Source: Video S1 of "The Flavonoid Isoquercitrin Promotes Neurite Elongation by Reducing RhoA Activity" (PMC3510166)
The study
The authors grow NG108-15 cells (mouse neuroblastoma/rat glioma hybrid line) on laminin-coated plastic or glass, add the plant flavonoid isoquercitrin, and test what it does to cell shape, neurites and Rho GTPase signalling.

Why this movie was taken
It is part of the basic live description of cells in isoquercitrin (40 µM in the standard protocol, added one hour after seeding). Single panel, greyscale transmitted light, no fluorescent marker. Probably taken on a Zeiss live-cell station with a 20× 0.8NA objective, where filming began 1.5 h after the drug was added; the caption does not name the microscope. The printed clock runs from 00:00:00 to 08:33:45 (apparently h:min:s), whereas the caption says the movie covers the 6th to 9th hour; the two do not clearly agree, and the time of clock zero relative to drug addition is unsure. Frame interval not stated. Scale bar 50 µm. There is no untreated control in this movie.

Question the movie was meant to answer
How do the shape and position of a cell and its processes change over time in isoquercitrin?

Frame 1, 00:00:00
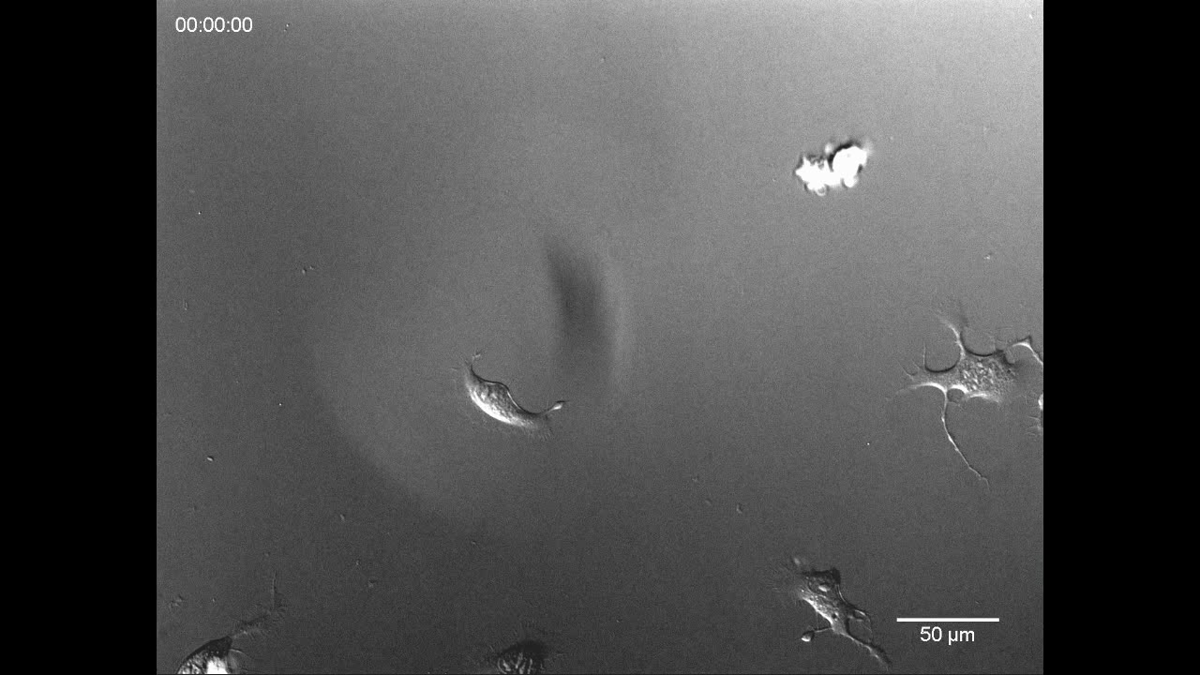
These NG108-15 cells are neuron-like hybrids that grip laminin mainly through integrins, and the actin and microtubules behind those contacts set their shape. In such cells generally, Rac and Cdc42 drive actin assembly in lamellipodia and filopodia, RhoA drives actomyosin contraction, and microtubules support a neurite as it lengthens. The balance decides whether a process extends, retracts or tows the soma along. The experiment asks how that balance plays out over hours in isoquercitrin; without an untreated control, behaviour here cannot be credited to the drug.

The cells have already attached, spread and broken symmetry, but to different degrees. The cell at the right edge is multipolar: its flat, granular soma sends out several tapering processes, one a thin neurite about 50 µm long. Its margin curves inward between them, as expected when contractile cortex is strung between firm adhesions. The central cell is a simpler crescent, with a concave edge, a fringed convex side and a short process ending in a small knob, possibly a growth cone or a retracting tip. A cell below is elongated with short processes, one also knobbed. The rounded, highly refractile clump is probably poorly attached or dying cells. One frame cannot show which processes are growing.

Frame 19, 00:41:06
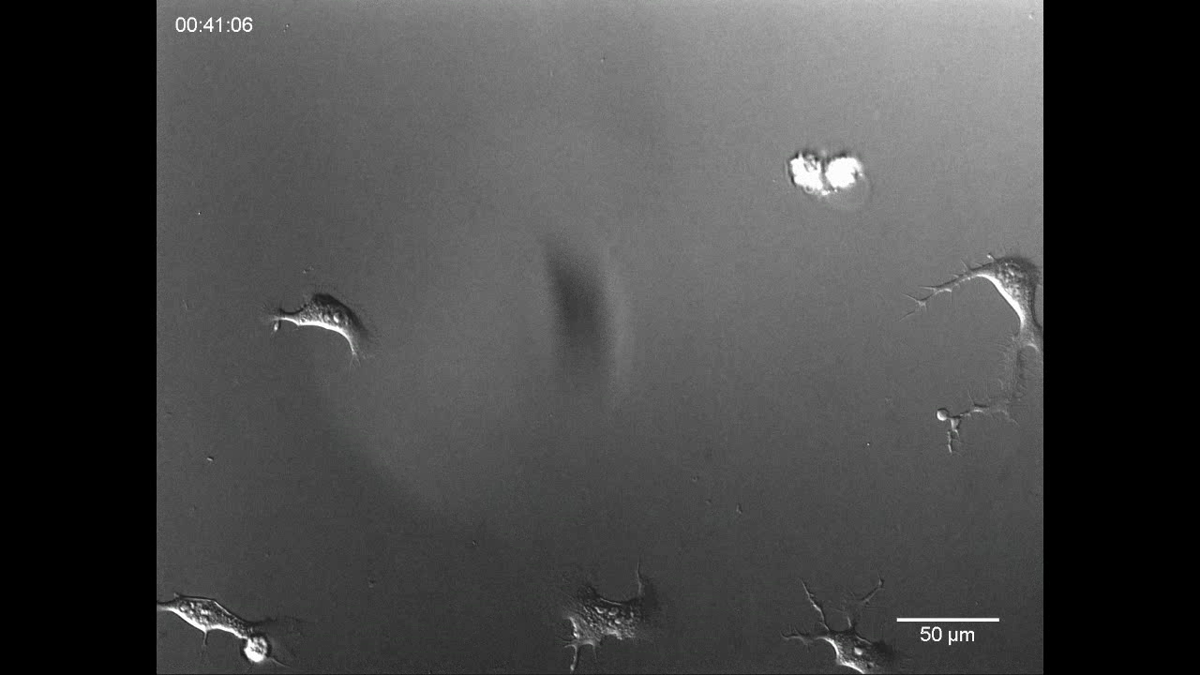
The cells are migrating, and their movement is what reshapes their processes. The central cell follows a curved path of roughly 150 µm, over 3 µm/min if the clock is right, with its fringed convex side leading. That side is therefore probably a Rac/Arp2/3-driven lamellipodium, while myosin tension pulls in the concave rear. The knobbed process ends up behind the cell and shortens, which favours a retracting tail over a growth cone.

The right-hand cell moves about 50 µm. The branch point of its former side processes stays anchored, so they are drawn into a long, branched tail: it lengthened because the soma left, not because its tips grew. The ends hold less well. The lower branch loses roughly 20 µm of length, and by 00:41:06 the left branch, still gripping one sample earlier, has retracted about 25 µm into a round knob, as the tail thins. A new filopodia-bearing process forms mostly by the same towing late on, as a front lamella narrows while its tip gains only about 10 µm.

The lower-right cell turns star-shaped. The clump never spreads and gains a smooth, translucent bulge, probably a large bleb on a dying cell.

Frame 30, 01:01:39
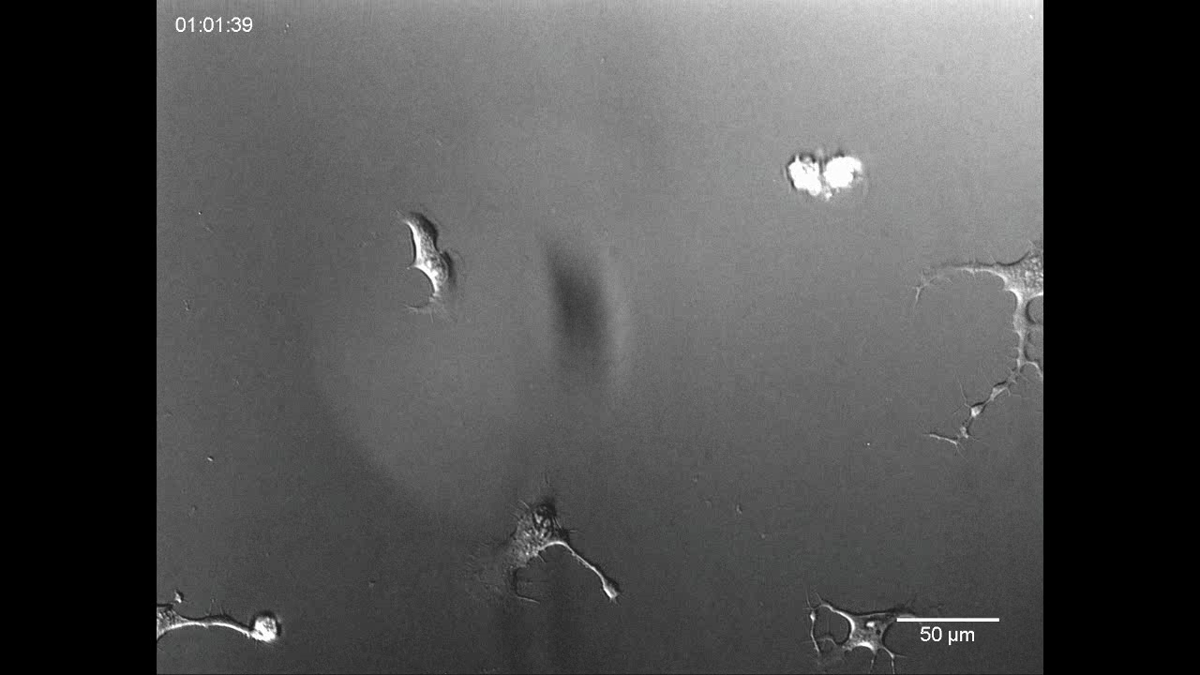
The lower-middle cell goes through a full cycle of tail formation and release. It gives up its multipolar shape by 00:47:57 and polarises, with a fan of fringed lamella leading. Its rear tip then holds still for about 7 min while the soma advances some 20–25 µm, drawing the tail out thin to nearly 60 µm. By 01:01:39 the tip has let go, moving roughly 45 µm toward the soma and ending in a blunt bulb, so the tail shortens by over a third. Probably rear adhesions failed under RhoA/myosin tension and the tail's own elasticity.

The crescent cell keeps migrating, near 3 µm/min, turning as its convex front swings round; short strands on its concave rear are probably retraction fibres.

The right-hand soma moves away out of view. Its left process stays anchored, while the lower tail condenses into a beaded strand. The lower-left soma likewise leaves a thin process ending at the refractile ball, which could be a swollen tip or a rounded cell.

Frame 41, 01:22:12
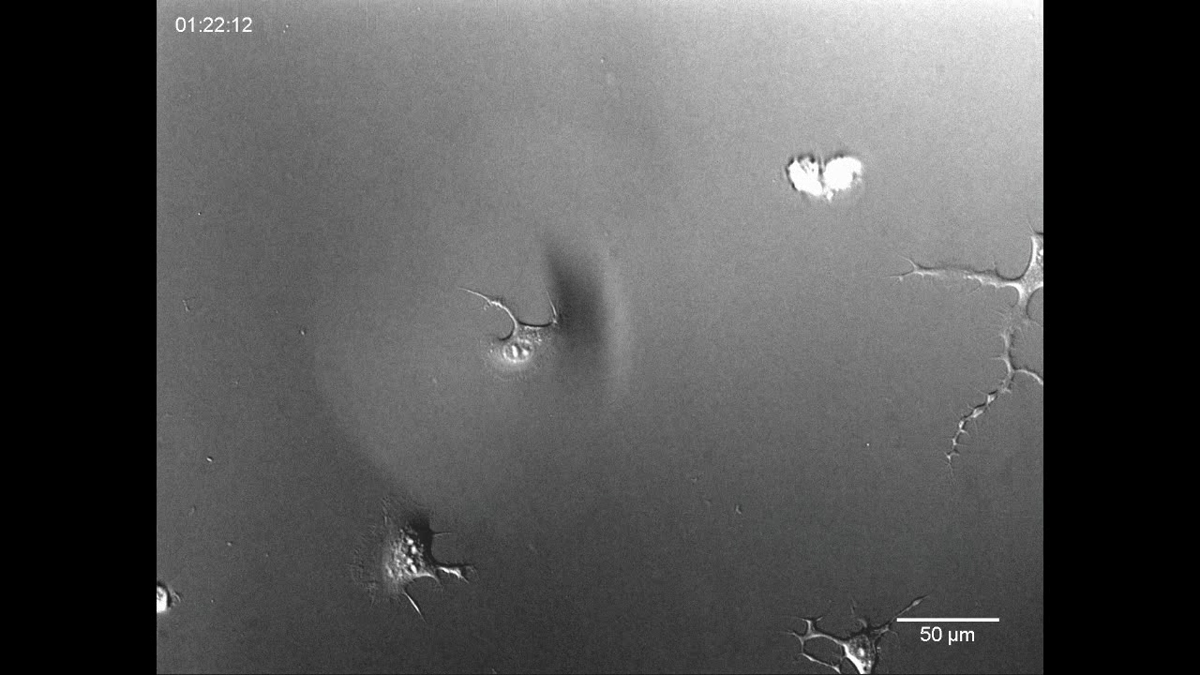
The two free-moving cells keep migrating while their rear adhesions fail and re-form, so their tails are short-lived. The former crescent cell draws its trailing end into a tail about 30 µm long by 01:08:30, and loses it by 01:15:21, one sample later. It then turns: its soma advances some 20 µm behind a broad, flat lamella while one rear tip stays nearly still, so that process roughly doubles in length. This again is towing, not tip growth. The opposite arm is probably the remains of its previous front.

The lower-middle cell travels about 65 µm in 20 min behind its fringed lamella. Its freed tail follows and shortens to roughly 20 µm, then splays into points at the rear, probably by re-adhering.

The lower-left process straightens, then its ball jumps about 40 µm after the departing soma, so the two are mechanically linked.

By contrast, the right-hand cell's left process straightens and its tip moves outward roughly 8 µm, now forked: possibly true extension.

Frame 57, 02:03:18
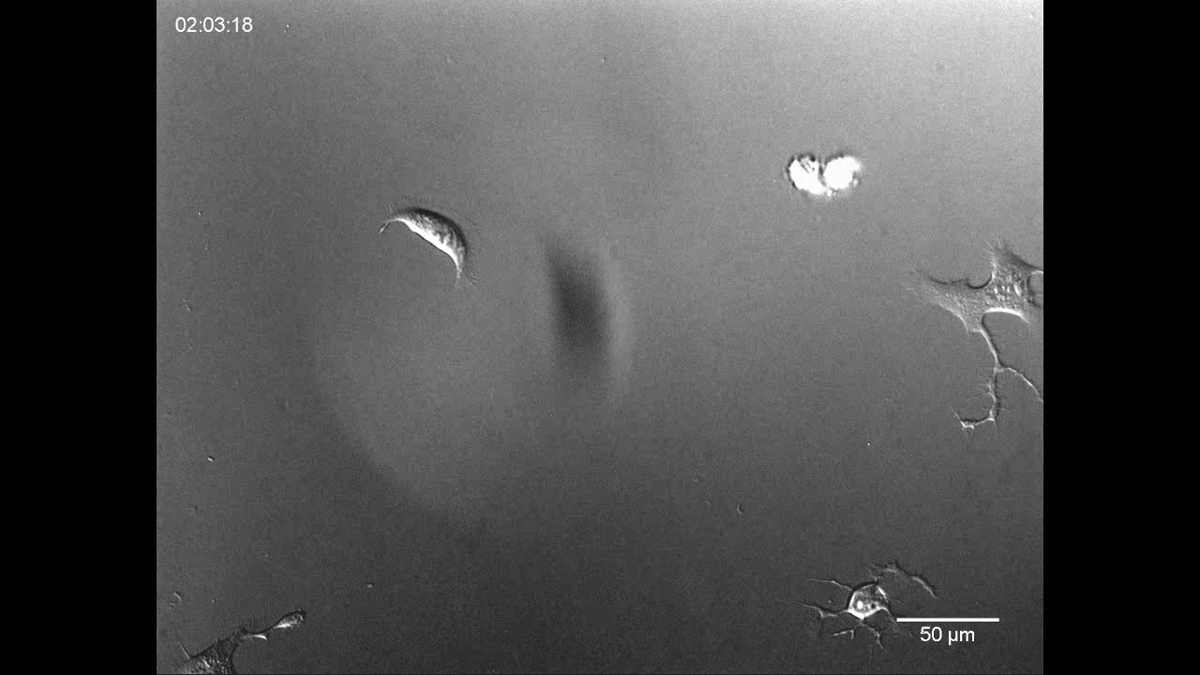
The lower-right cell now gives the clearest case of a process growing from its own tip. It unfolds from its looped shape and moves its soma inward. Then, between 01:42:45 and 01:49:36, the broad, fringed tip advances about 25 µm while the soma hardly moves, so towing cannot explain the growth; actin protrusion with microtubules following is likely. By 01:56:27, one sample later, that 50 µm process is already gone, and by 02:03:18 the rounded soma bears short, branched processes, so the extension was unstable.

The crescent cell sheds its long rear arm by 01:42:45 and curves round at about 3 µm/min, rebuilding its crescent through a triangular stage, so its polarity persists without a fixed shape. The lower-middle cell does not keep one tail. Its tail thins, and at 01:42:45 the dense end lies almost 20 µm from the soma with only faint fibres between, so it has either broken or is held by a strand too thin to see. By 01:49:36 the dense end has left that place and a broad, fringed process of about 40 µm spans the gap, narrowing to a knobbed tail of about 30 µm by 01:56:27.

The right-hand cell's soma returns into view as its left process widens into a lamella. That process's tip gained no further ground, weakening my earlier suggestion of true extension.

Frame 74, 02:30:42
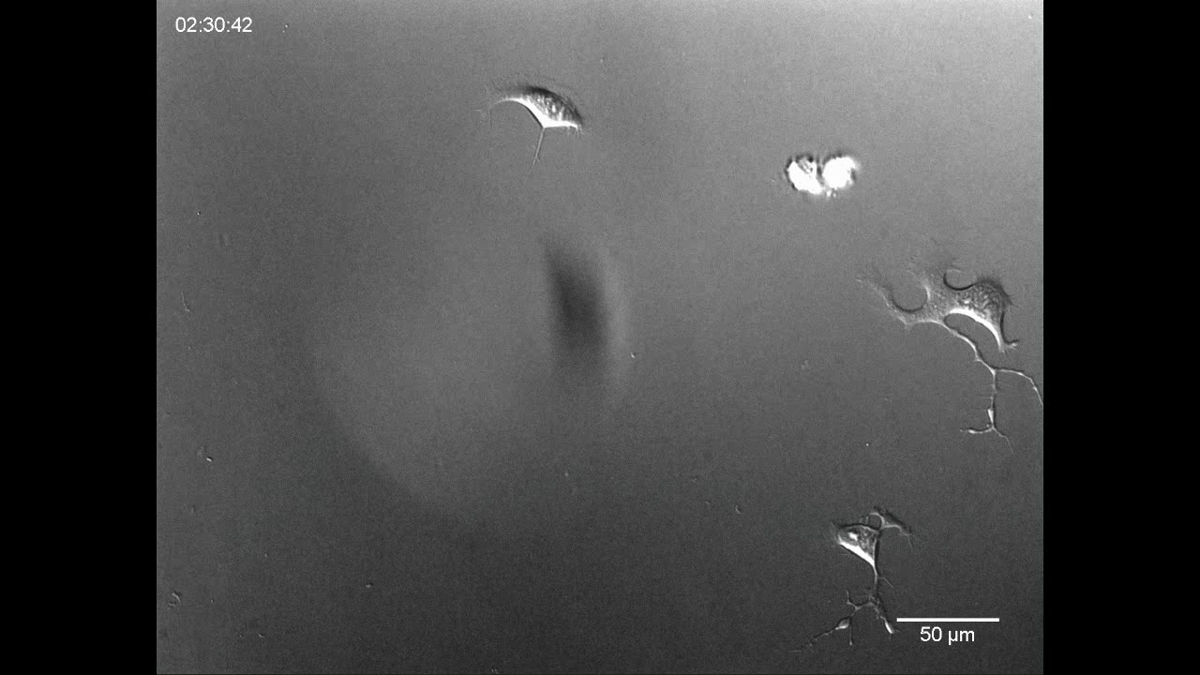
Soma movement is again pulling out new processes, most clearly in the lower-right cell. Its soma stays put until 02:17:00, while one side process seems to lengthen by roughly 10 µm, possibly by true tip growth. The soma then travels about 30 µm in 14 min behind a fringed front. The branch tips left behind stay nearly still, so the short processes become one long branched tail, probably because laminin contacts hold while the cell body is pulled forward.

The crescent cell keeps its 3 µm/min pace. Its first tail, about 30 µm long, loses its grip and splays again after the tip slips some 20 µm, and is lost by 02:30:42. A small spike on the concave rear has meanwhile been drawn into a straight 20 µm process, its tip slipping only about 10 µm while the soma moves almost 30 µm.

The right-hand cell's left process advances about 25 µm, with the soma following and the beaded tail's branch point fixed. It was therefore a leading protrusion, so I doubted its extension too soon. The scalloped lamella suggests contractile edges between adhesions.

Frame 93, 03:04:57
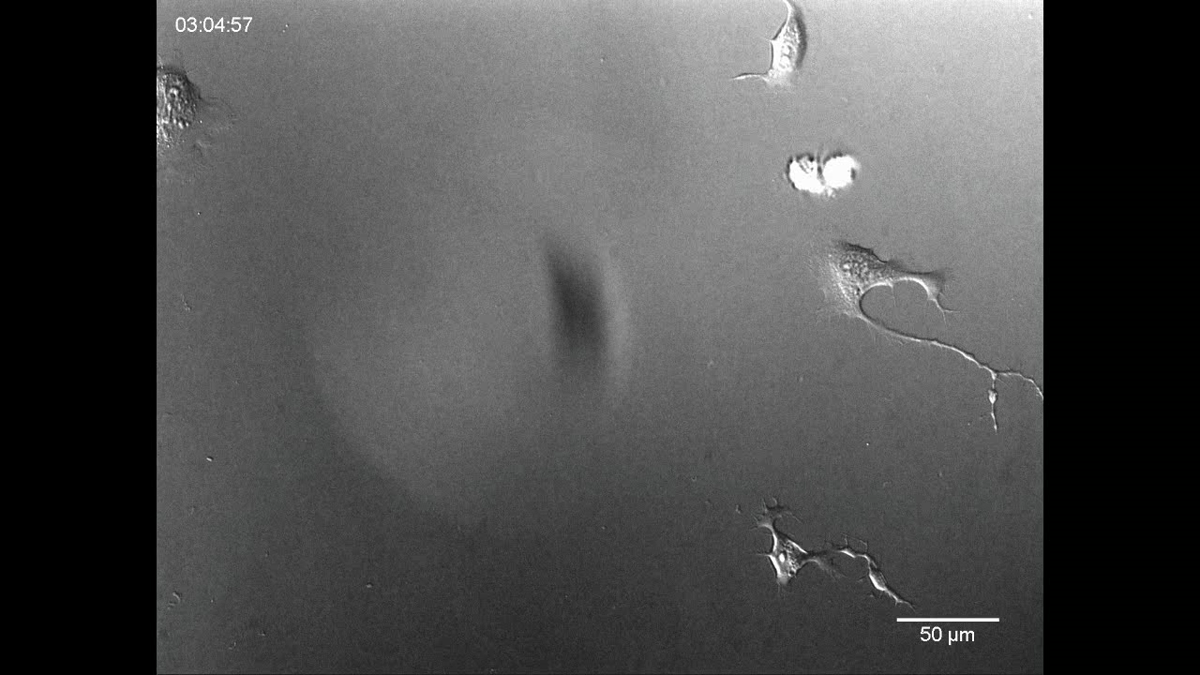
The right-hand cell completes a process-led move: its soma flows into the left process I called leading, covering roughly 28 µm between 02:37:33 and 02:44:24, then slowing. The tail's branch point stays fixed, so the segment behind the soma about doubles to 70 µm by towing. The old rear corner slips after the soma and widens into a lamella by 03:04:57, possibly a second front competing with the first.

The lower-right cell advances, and its branched tail simplifies to one main strand. It then reverses: by 02:58:06 a thin process reaches some 50 µm ahead, its tip having advanced about 17 µm while the soma moved back about 13 µm. The tail turns wavy, as expected if it loses tension. By 03:04:57 the process has shortened and broadened, so its extension is again temporary.

The crescent cell loses its rear process by 02:37:33, passes through a spindle shape and becomes a crescent again, at nearly 4 µm/min. Another cell enters at the left edge with a fringed lamella; its identity is uncertain.

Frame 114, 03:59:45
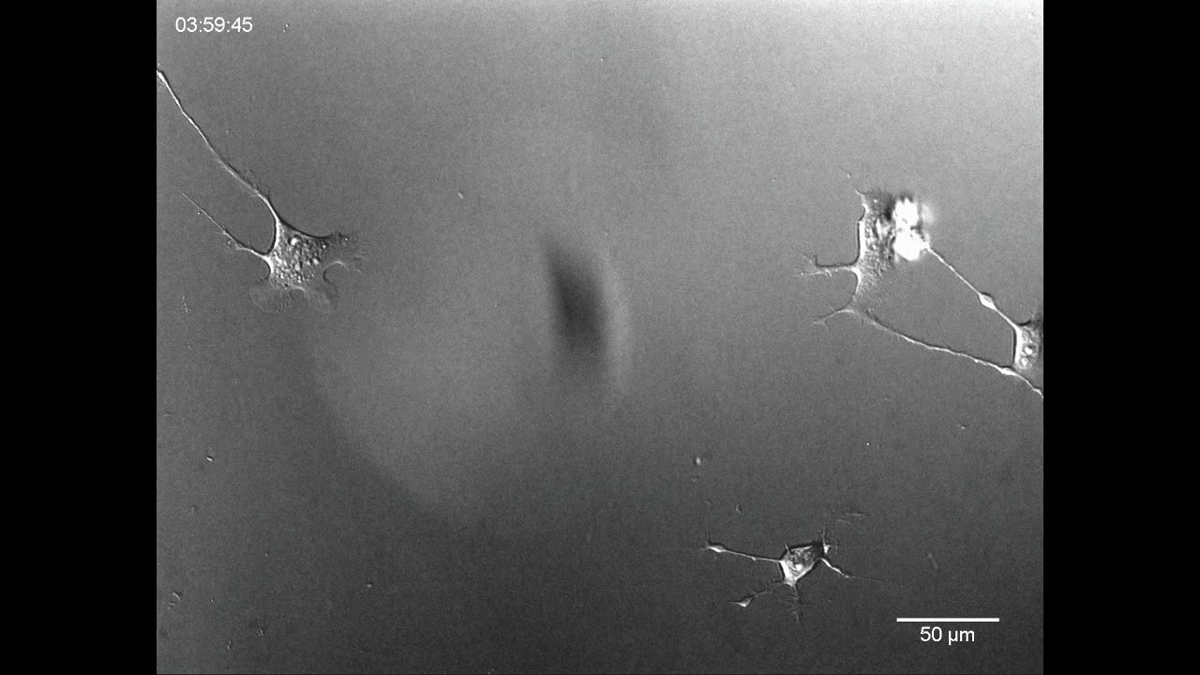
Contact now couples cells that had moved separately. The crescent cell already abuts the refractile clump by 03:18:39; both then move, and the clump has shifted about 35 µm by 03:39:12. The migrating cell probably drags it, which supports weak substrate attachment. The clump lodges against the right-hand cell, and the crescent cell pulls away at 3–4 µm/min, drawing a beaded tether to 55 µm.

The crescent cell's earlier rear tail was not purely towed: between 03:25:30 and 03:39:12 its splayed, fan-like tip advanced roughly 25 µm opposite to the soma, so tip growth probably contributed. The tip then lets go, collapsing to a knob beside the soma by 03:46:03.

The right-hand cell's widened corner withdraws into a thin process, so the possible second front failed. Its lower tail branch collapses into a knob, but the main tail holds.

The lower-right cell absorbs its old tail and becomes stellate; late on, one process tip gains about 15 µm with the soma nearly still, another tip-driven extension.

The newcomer moves inward behind fringed lamellae, trailing over 80 µm of process, probably towed, though its tip lies out of view.

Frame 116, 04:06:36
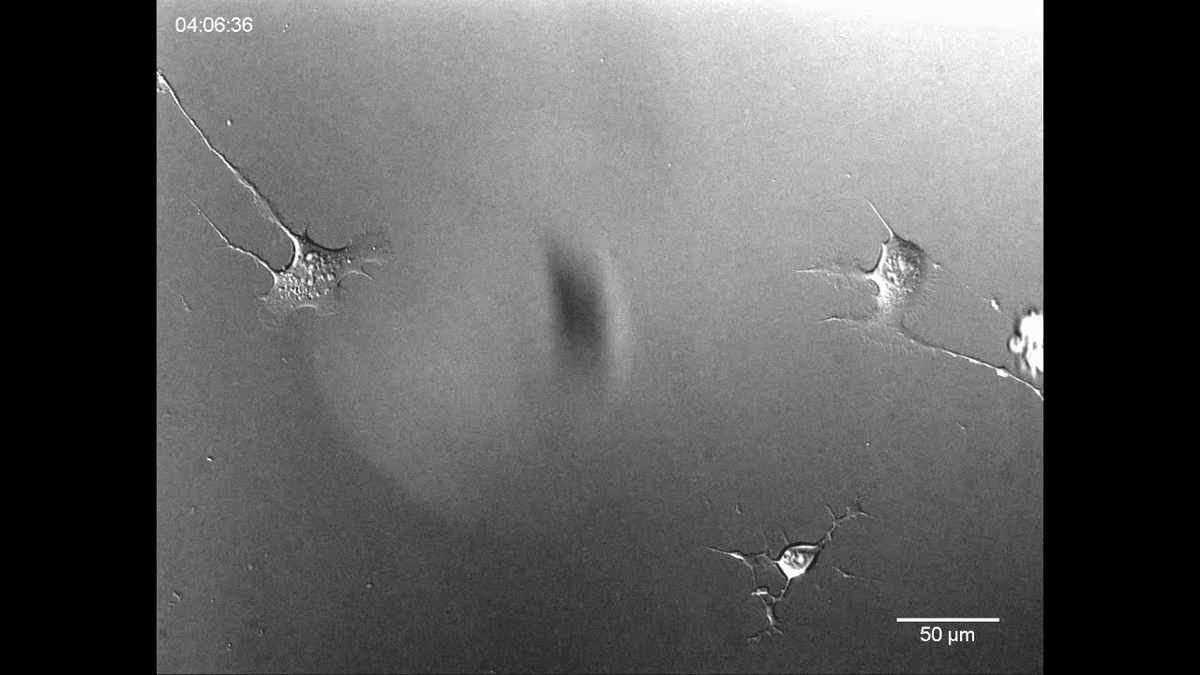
The contest over the refractile clump ends: its broad contact with the right-hand cell fails, and within one sample it shifts about 80 µm to roughly where the departing crescent soma had been. The beaded tether probably stored enough tension to pull it free, supporting weak anchorage. A hair-thin thread with a bead, close to where the tether's bead lay, still runs from the clump toward the right-hand soma. It may be adherent tether left behind, or membrane newly drawn out between the two, in which case they are still joined.

The right-hand soma moves about 20 µm toward its anchored tail and compacts. Its upper corner becomes a straight 20 µm process by towing, while its left arms thin. The radial fringe around it could be retraction fibres from shrinkage or new filopodia.

The lower-right soma stays put while its processes branch, so towing cannot explain the change. The upper process lies where a faint lamella had been, suggesting lamella consolidation; the lower one reaches new ground, probably by actin-driven tip growth. The process on its far side fades to a short strand no longer joined to the soma.

The newcomer advances about 10 µm behind fringed lamellae.

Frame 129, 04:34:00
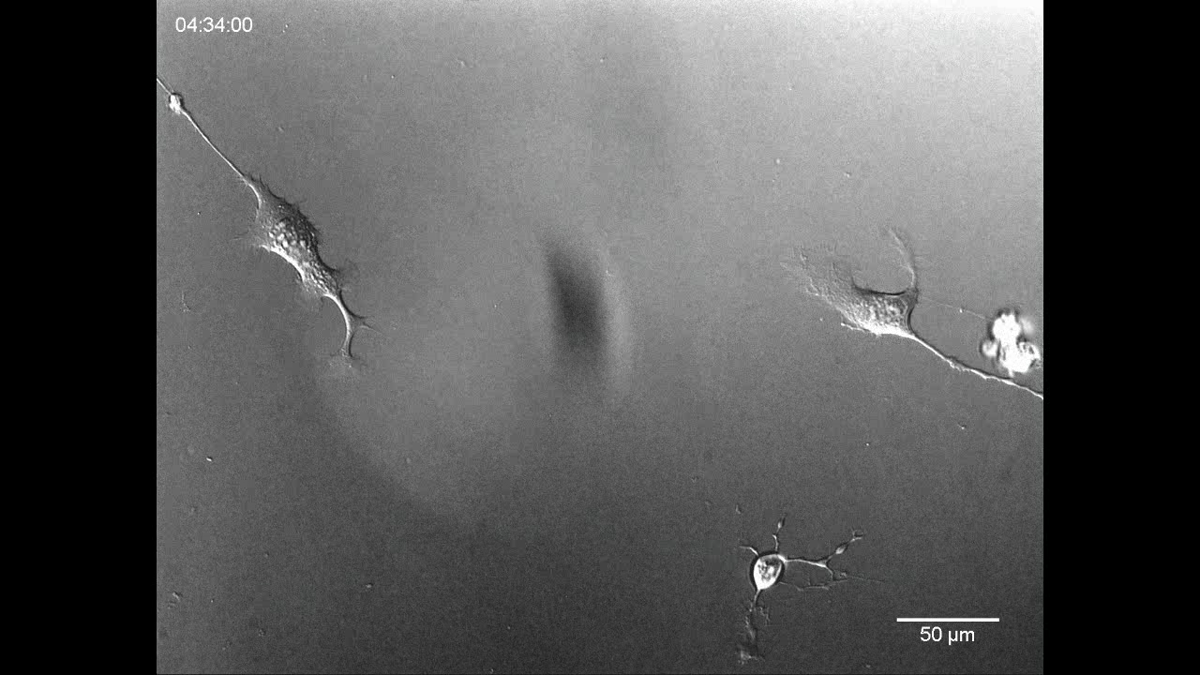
The right-hand cell settles a front-rear competition. Its soma moves about 25 µm toward the anchored tail by 04:20:18 while its left tip holds, restretching that arm; the upper process roughly doubles, mostly by towing. A sheet spreads along the tail toward the clump by 04:27:09, then withdraws as the left arm widens into a lamella and the soma moves back. Rac-driven protrusion on one side and myosin tension on the other probably decide this. From 04:13:27 a continuous beaded thread joins soma and clump, so the two cells were drawn apart without parting fully.

The newcomer also reverses, losing its fringed lamellae and side process and moving about 20 µm toward its straight, probably taut tail. The tail's knob slips inward about 12 µm only at the end, suggesting its adhesions held until then.

The lower-right cell's lower process gains about 18 µm by 04:13:27 with the soma nearly still, supporting tip growth. The soma then shifts away and rounds up, and that process turns faint and granular, perhaps failing.

